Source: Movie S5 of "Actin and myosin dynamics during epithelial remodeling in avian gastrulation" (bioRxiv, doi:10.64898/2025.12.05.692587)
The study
The authors made transgenic quail lines reporting actin and myosin and used them to film how epithelial cells rearrange, divide and leave the epiblast in embryos cultured outside the egg.

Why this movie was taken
It places side by side a cell at the primitive streak (left column, labelled "Cell ingression") and a cell in the central epiblast away from the streak (right column, labelled "Cell extrusion"), in stage HH 3 embryos with no drug treatment stated. Myosin-tdTomato (magenta) reports myosin; LifeAct-mNeonGreen (green) reports actin. Rows from top to bottom: merge, myosin, actin. White arrowheads mark the cell of interest at the start. Frames were taken every 13.0 s (left) and 18.3 s (right). Each column has its own clock (hour:min:sec), ending at 00:16:54 on the left and 00:36:41 on the right, so the columns are not synchronised; the left probably holds its last image while the right continues. The visible area on the right differs between first and last frames. Scale bars 5 µm.

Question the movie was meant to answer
How are actin and myosin distributed in each marked cell over time, how does its apical outline change, and do the two cells behave alike or differently?

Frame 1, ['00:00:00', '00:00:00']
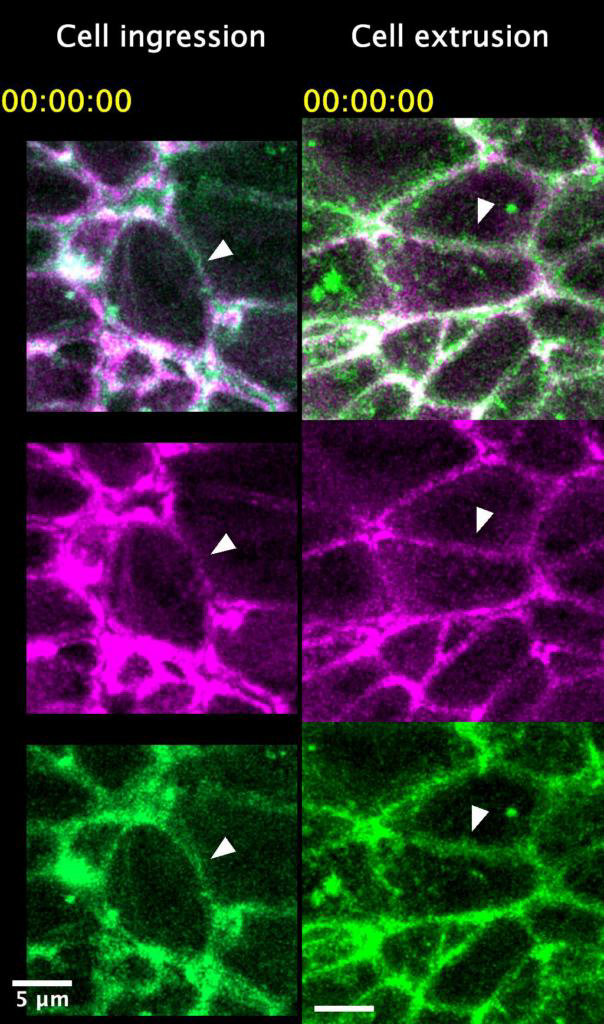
The epiblast is a sheet of epithelial cells joined near their apical surfaces by junctions lined with actin and myosin II. Myosin pulling on actin can shorten individual junctions or, from a meshwork across the apex, draw the whole surface inward. At the avian primitive streak, cells shrink their apices and ingress through an epithelial-to-mesenchymal transition to form mesoderm and endoderm. Away from the streak, single cells can also be expelled. The experiment asks whether these two exits use the same contractile machinery.

Both exits appear to be at an early stage, as the marked apices are still open. The streak cell has a smooth oval apex roughly 8 by 11 µm. LifeAct outlines it thinly, but myosin is weak along the border by the arrowhead and much stronger around the small apices beside it, which are perhaps already constricting. Faint lines inside the oval suggest a sparse apical network.

In the central epiblast, the arrowhead tip lies inside an elongated, tapering cell, near its border with the cell below, so later frames must confirm which one leaves. Both cells have moderate junctional actomyosin. The lower one has more speckled myosin across its apex and borders a strong, cable-like line of actin and myosin. Tension cannot be read from intensity alone.

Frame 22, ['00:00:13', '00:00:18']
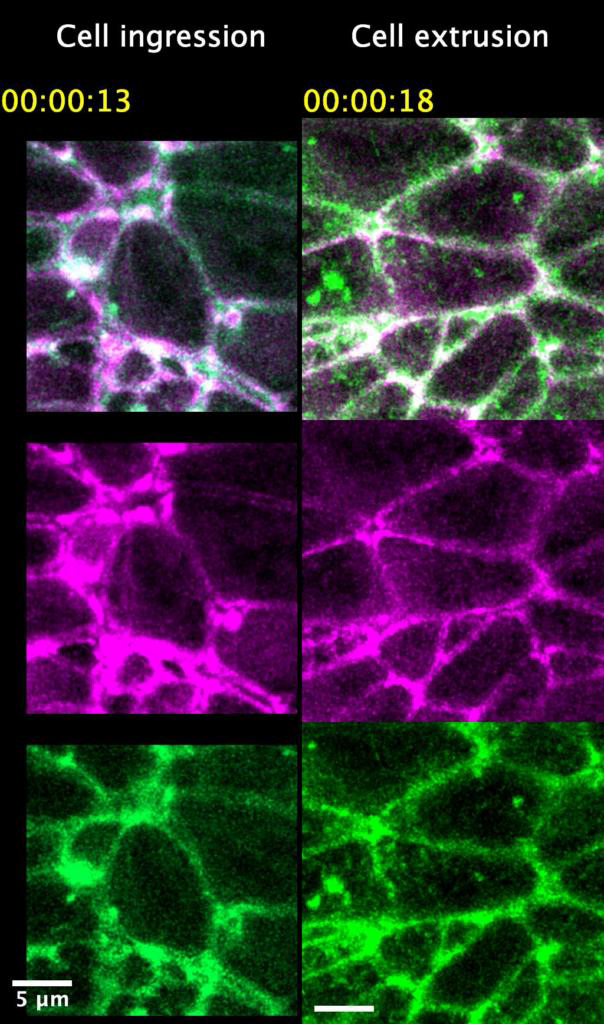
Neither marked cell has begun to leave in a detectable way. In these 13 s (streak) and 18 s (central epiblast), both apices keep their outlines and neighbours to within frame-to-frame variation. Myosin II can assemble and pull within tens of seconds in other epithelia, but one short interval cannot tell a resting apex from one held under balanced tension.

The streak cell stays open and oval, with sparse apical myosin and a thin LifeAct rim, while myosin remains concentrated around the small apices and vertices beside it. In the central epiblast, both candidate cells keep their elongated apices. Myosin and actin remain strong at the shared vertices and along the cable below the lower cell, whose short end junction is marked only by weaker myosin and patchy LifeAct. Some of these borders look crisper, but a slight focus shift could explain that, so it is not evidence of recruitment. Which of the two will extrude remains open.

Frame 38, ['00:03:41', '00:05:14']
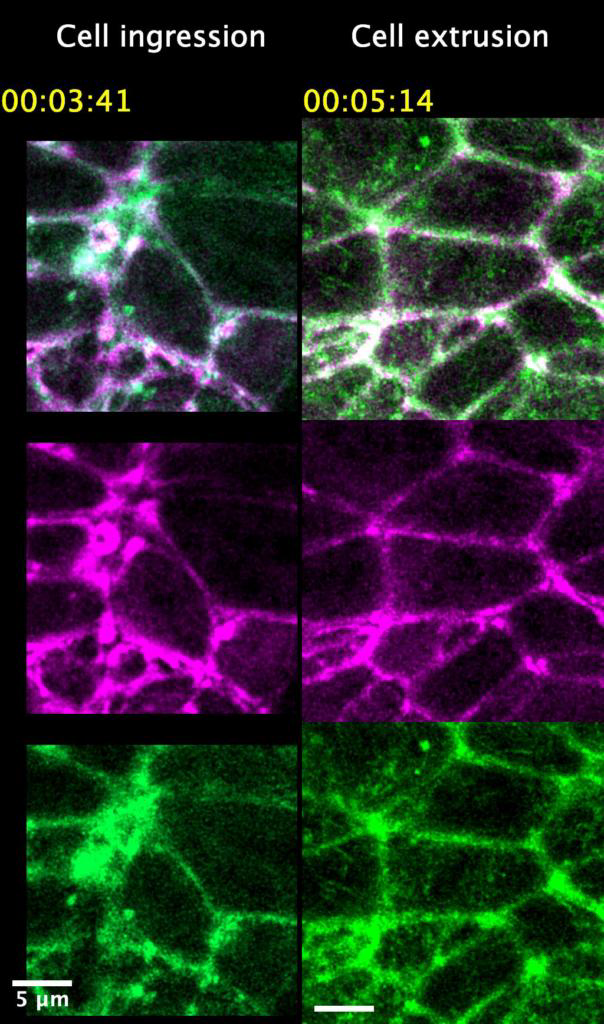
The streak is actively constricting: the small cell beside the marked cell closes its apex first, mostly within about two minutes, from several micrometres across to a compact myosin ring with a tiny dark centre. LifeAct builds into a dense, patchy mass around it, as expected if shortening junctions concentrate actomyosin, though new assembly could add to it. The marked cell follows more gradually. Its apex shrinks to roughly 7.5 by 9 µm and tapers toward the constricting neighbour, where myosin gathers into a spot at its tip, while its opposite end stays broad. Shrinkage is therefore uneven, probably led by particular junctions or by the neighbour's pull. Its faint apical lines fade without a strong medial myosin pool replacing them.

In the central epiblast, neither candidate apex shrinks appreciably over about five minutes. The lower cell's once-patchy end junction straightens and LifeAct becomes more continuous along it, suggesting junctional reorganisation or better focus. Which cell will extrude is still undecided.

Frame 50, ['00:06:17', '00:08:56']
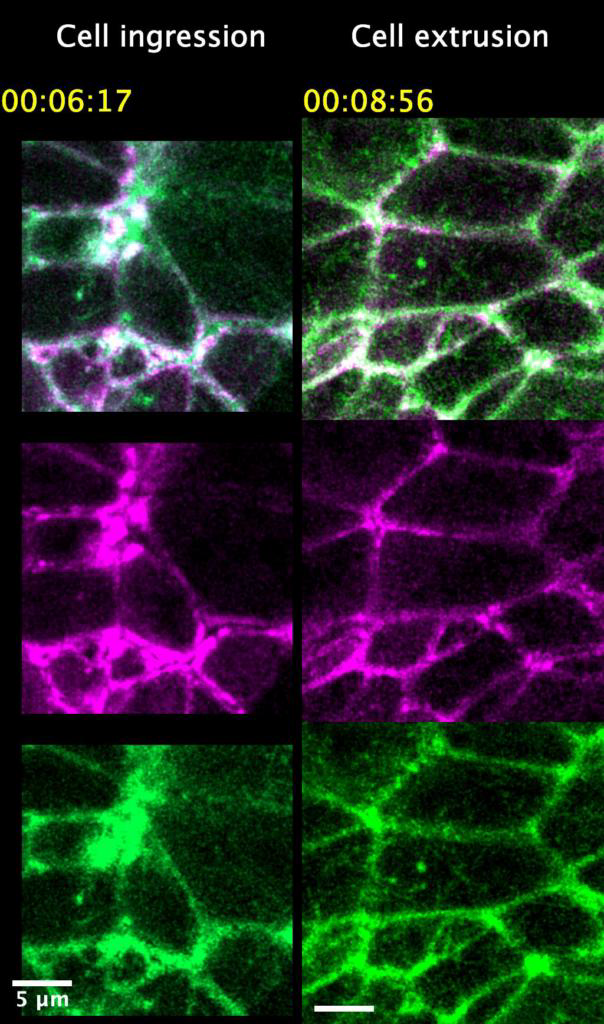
The marked streak cell keeps losing apical area, shrinking to roughly 6.5 by 8 µm as its oval becomes a wedge pointing at the constricted neighbour. The cell on its opposite flank reaches toward it, and the two now meet along a thin, nearly straight junction where myosin-rich small apices lay before. Myosin remains dense at the narrow tip and along the broad base, but sparse on both long sides and across the apex. Pulling from the ends, or by neighbours, therefore fits better than a uniform ring or a strong medial network. The neighbour's myosin ring collapses into compact clumps within the LifeAct mass, consistent with near-complete apical closure.

In the central epiblast, both candidate apices stay large. The dense actomyosin at one end of the lower cell fades progressively over about two to three minutes, perhaps through local disassembly or relaxation, although a focus change could contribute. Nothing yet identifies the extruding cell.

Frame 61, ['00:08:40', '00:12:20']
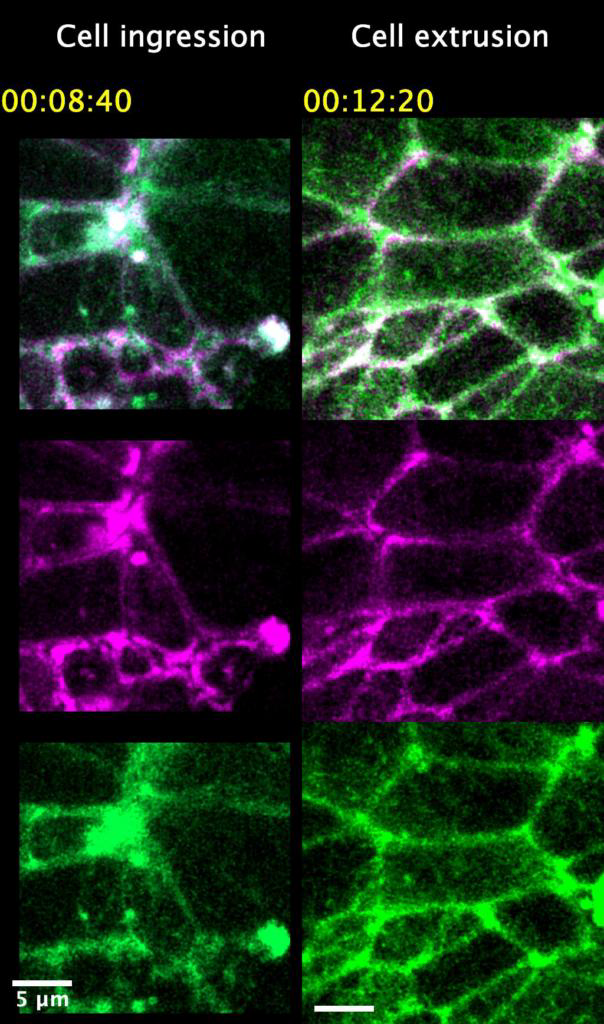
The marked streak cell continues to lose apical area, now a narrow triangle of roughly 5.5 by 6.5 µm still drawn toward its collapsed neighbour. That neighbour's myosin clumps merge into one compact focus inside the LifeAct mass, with a separate bright dot at the marked cell's tip. This is consistent with contractile remnants being packed together as the apex closes. Myosin persists at the tip and along the base, while LifeAct at the base becomes faint and patchy, from either actin loss or cells sinking from the focal plane.

In the central epiblast, the lower cell becomes the stronger extrusion candidate. Its apex narrows and shortens modestly, and LifeAct rises across its surface more than in the upper cell, late in the interval, perhaps a medial actin network. A shared corner also separates into two vertices linked by a short, myosin-rich junction, bringing the upper cell against the lower cell's end neighbour. The lower cell has therefore probably lost a contact, without an obvious complete myosin ring.

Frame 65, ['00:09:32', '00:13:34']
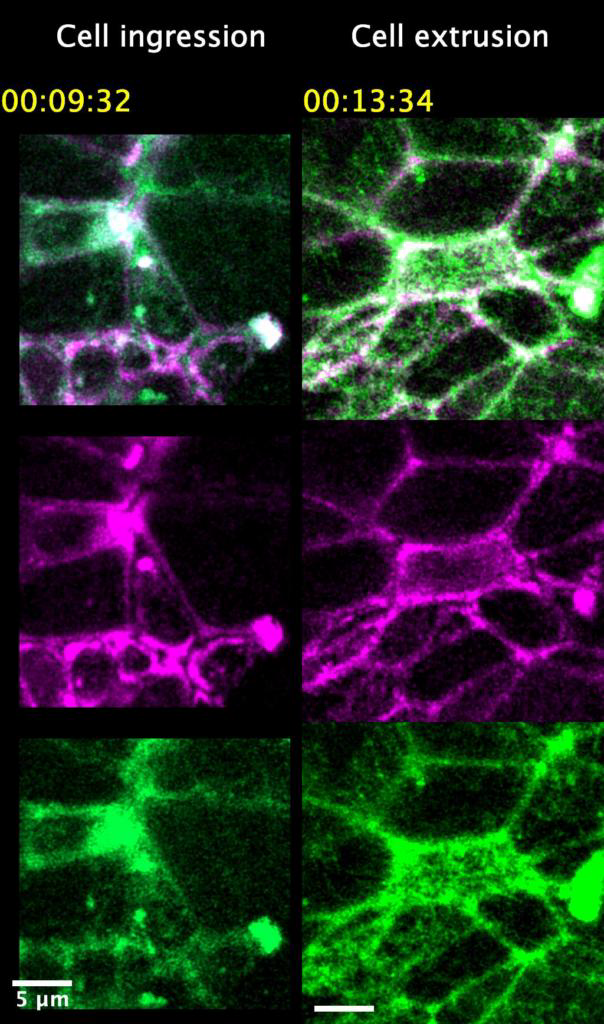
The extruding cell in the central epiblast has now declared itself: the lower candidate begins strong apical contraction, while the upper one stays open and dim. In about 74 s its apex shortens from roughly 14 to 11 µm and narrows slightly, with its long borders bowing inward. LifeAct rises first across the apex and resolves into a patchy mesh. Medial myosin becomes clear only in the last 20 to 40 s, as myosin also brightens along most of the perimeter. A medial actomyosin network pulling together with the junctions would explain this, though crowding of existing material into a smaller apex could add to the signal. The new contact between the upper cell and the end neighbour lengthens, supporting the neighbour exchange noted earlier.

The marked streak cell keeps shrinking, losing roughly a third of its apex over 52 s (about 20 to 13 µm²), without a comparable medial network. Along one long side its own myosin-lined edge peels about 1 µm away from the neighbour's border, leaving two parallel lines where there had been essentially one. Its contractile edge is therefore probably drawing in faster than the neighbour follows, with its own slack membrane perhaps spanning the gap. So far, the two exits use actomyosin differently.

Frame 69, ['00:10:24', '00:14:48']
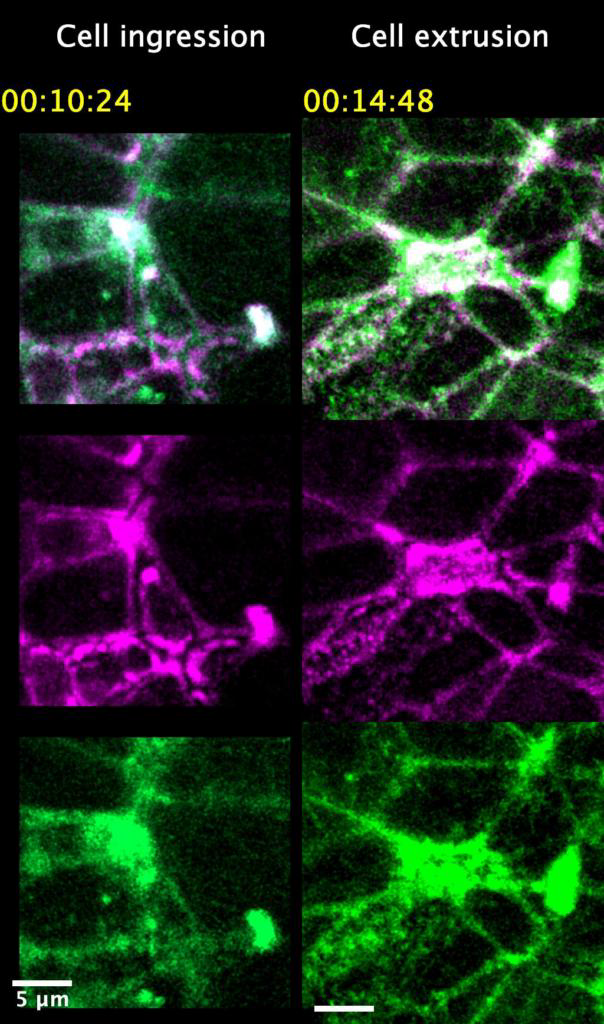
The extruding cell is now contracting fast across its whole apex. In 74 s the apex shortens from about 11 to 8 µm and narrows to about 4 µm. Myosin first intensifies at one corner, then patches spread across the surface until the medial signal nearly matches the border. LifeAct condenses from a mesh into an almost continuous mass with spikes at the junctions. Medial and junctional actomyosin therefore probably pull together, with crowding adding to the brightness. Surrounding cells stay broad and are drawn inward. Between the upper cell and the end neighbour, the contact lengthens into a myosin-rich junction, so neighbours already begin sealing together before the apex closes.

The streak cell keeps closing more slowly, from about 13 to 10 µm² in 52 s. Myosin strengthens along the long side that has peeled from its neighbour, reaching about twice the level on the opposite side, and the gap widens to about 1.4 µm. With the bright spot at its tip and the lined base, this makes a one-sided contractile rim around a sparse centre. The tip spot is now several micrometres from the collapsed neighbour's remnant, so that neighbour is less likely to be pulling it closed. LifeAct along its sides stays weak. This rim-led narrowing contrasts with the other cell's whole-apex contraction.

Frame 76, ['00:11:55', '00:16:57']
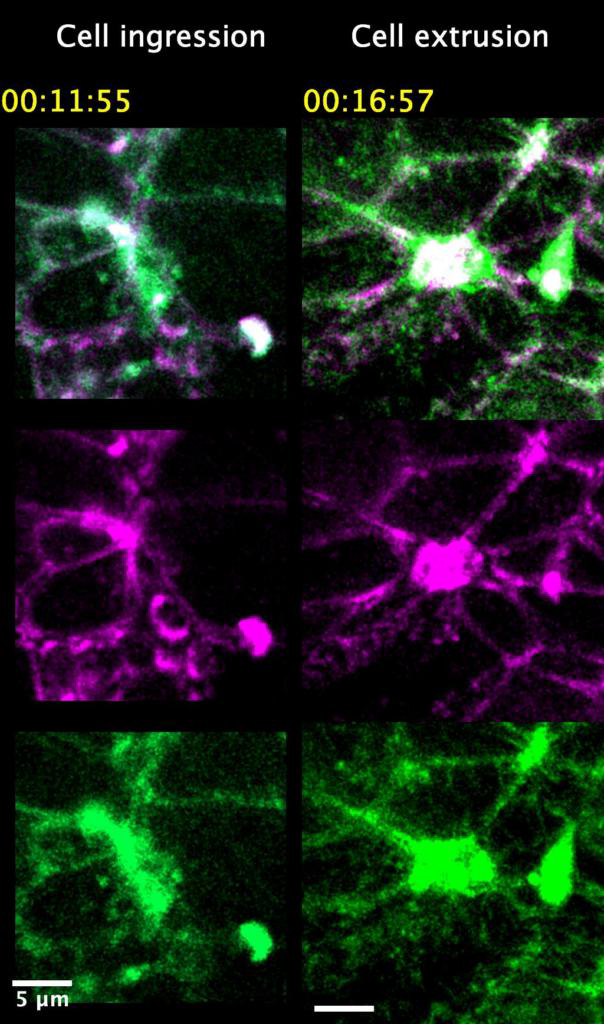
The marked streak cell rounds up as its one-sided rim draws in. The triangle becomes a myosin-lined apex of roughly 3 by 4 µm with a dark centre, thickest along the peeled flank and base and weak on the opposite side. The bright tip spot travels inward with the rim, away from the collapsed neighbour's remnant, so contraction of the cell's own border probably dominates. In under a minute LifeAct spreads from the remnant down into the space the rim has vacated, as an elongated band that briefly shows a small opening. Myosin is sparse in much of it. In a membrane-labelled recording from the same study, constricting streak cells show membrane blebbing and membrane fills the space beside the shrinking myosin rim, so actin-rich blebbing or ruffling membrane is the likeliest reading here, although its owner cannot be told.

The extruding cell shortens from about 8 to 5.5 µm, mostly in the first 75 s, with little loss of width, so its apex becomes a compact, rounded plug. Myosin fills it so completely that medial and border pools can no longer be separated, while LifeAct extends slightly beyond. Contraction then slows, perhaps because the packed cortex or surrounding cells resist. Myosin speckles in the neighbour below fade, which could reflect a focus change.

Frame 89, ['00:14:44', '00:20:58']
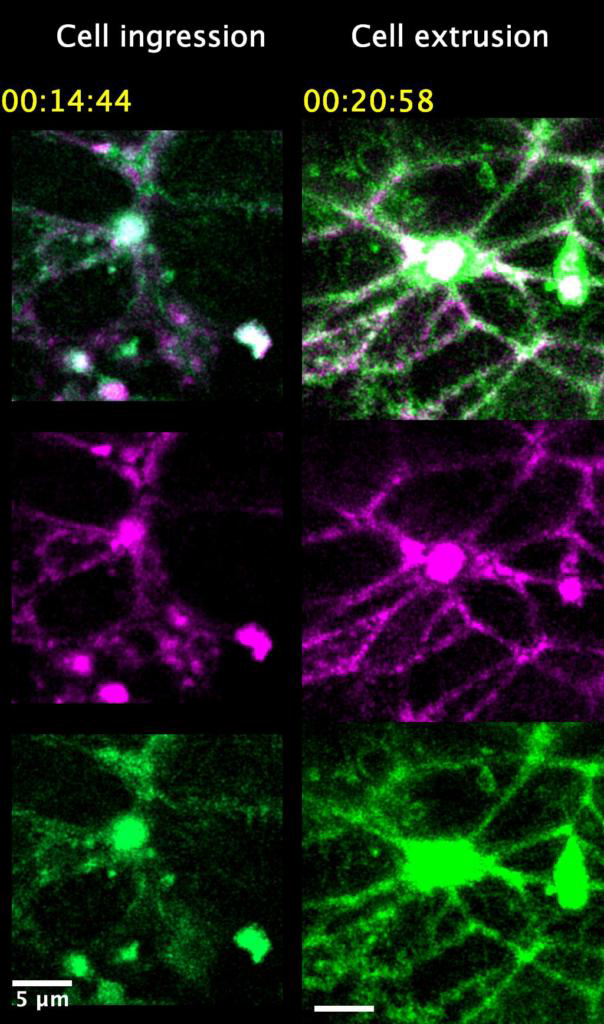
The marked streak cell closes its apex. Its myosin rim becomes a crescent, dense along the base and the side that peeled from its neighbour, with one end touching the actin-rich band and the open side facing the large cell on the other flank. Over about two minutes it shrinks to a faint spot with no detectable centre. It never forms a large, myosin-filled plug, which fits late constriction by an uneven junctional rim. The adjoining LifeAct band becomes lobed at about 12:47, consistent with blebbing membrane, then fades, probably through disassembly, retraction or sinking out of plane. A roughly 3 µm actomyosin ball remains where surrounding junctions meet, probably the collapsed neighbour's remnant rather than the marked cell.

The extruding cell pauses for over a minute, then rounds into a smooth myosin ball of about 3.5 µm. LifeAct stays broader and star-shaped, leaving a myosin-poor actin collar that could belong to this cell or its neighbours. Surrounding junctions converge on it like a rosette, and myosin collects separately at an adjacent corner, perhaps where neighbours are sealing. The lower neighbours' borders and speckles return together, so their earlier fading was probably focus. The direction of exit cannot be seen.

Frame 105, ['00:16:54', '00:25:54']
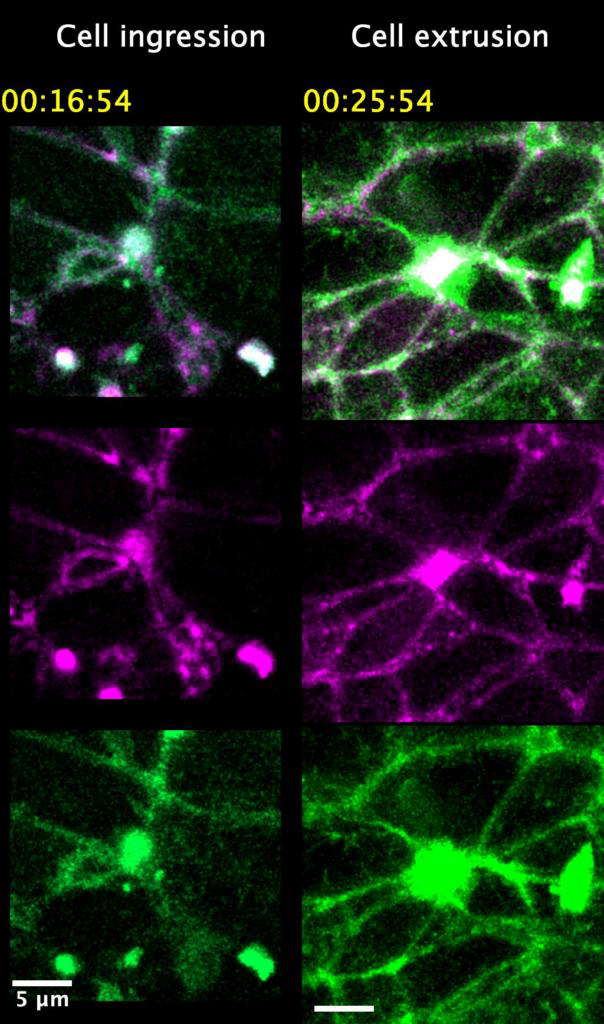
The extruding cell has not disappeared after closing its apex: its remnant persists and reorganises for about five minutes. The separate myosin at the adjacent corner merges or disperses within about 90 s, and the round myosin ball becomes an angular, elongated plug about 4 by 3 µm, with surrounding junctions attached. Unequal pulling by those junctions could shape it. LifeAct gathers from a broad star into a more compact mass. At about 22:30 a rounded, actin-rimmed lobe appears on one flank, and by 23:26 LifeAct fills that side while myosin stays sparse there. A bleb acquiring an actin cortex would fit, as would a protrusion from a neighbour. By 25:54 a thin, curved LifeAct strand with little myosin also leaves the mass along the line of a neighbouring junction, perhaps a retraction fibre or a thin protrusion. Clearer lower junctions partly reflect focus.

At the streak, the marked apex stays closed until its record ends at 16:54, with a small myosin spot left at the site. The collapsed neighbour's ball loses myosin brightness, by disassembly or sinking. The small apex beside that ball narrows from about 3 to 2 µm into a myosin-lined lens, so another cell may be constricting, although its edges also sharpen.

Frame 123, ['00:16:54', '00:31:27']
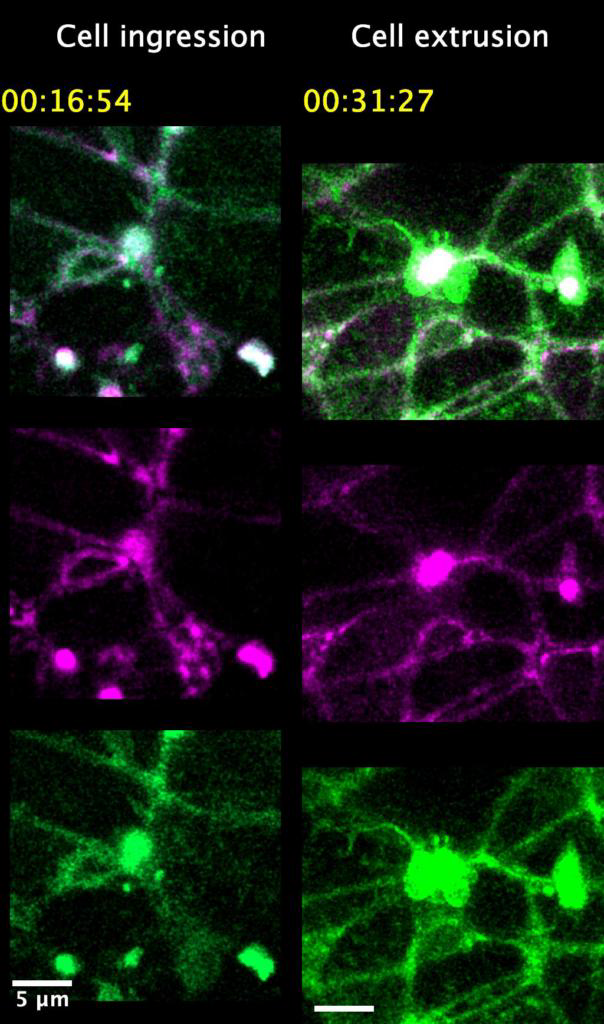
The extruding cell's remnant is separating from its neighbours' junctions and becoming a lobed body, rather than dispersing. By about 27:45, the tip where the lower neighbours' borders had converged on the plug lies beside it as a distinct corner. By 31:27 that corner has broadened into a rounded, myosin-lined arch. The neighbours are therefore probably sealing with each other and releasing the remnant, although a changing focal plane could reveal the same separation, and the surrounding myosin does dim.

As it loses these attachments, the plug loses its pointed corners and shrinks slightly to an oval of about 4 by 2.5 µm, consistent with less uneven pulling. LifeAct becomes a scalloped mass about 6 µm across, with short finger-like projections opposite the large flank lobe. The thin, myosin-poor LifeAct strand stays attached and reaches over 4 µm out, curving off the straighter neighbouring junction, as a retraction fibre or filopodium would. The flank lobe persists throughout, longer than a typical bleb cycle, so it may be stable cell or neighbour membrane. The authors describe this cell as an apoptotic extrusion, which lobes and projections would fit, but no death marker is present here.

The streak record has ended and adds nothing new.

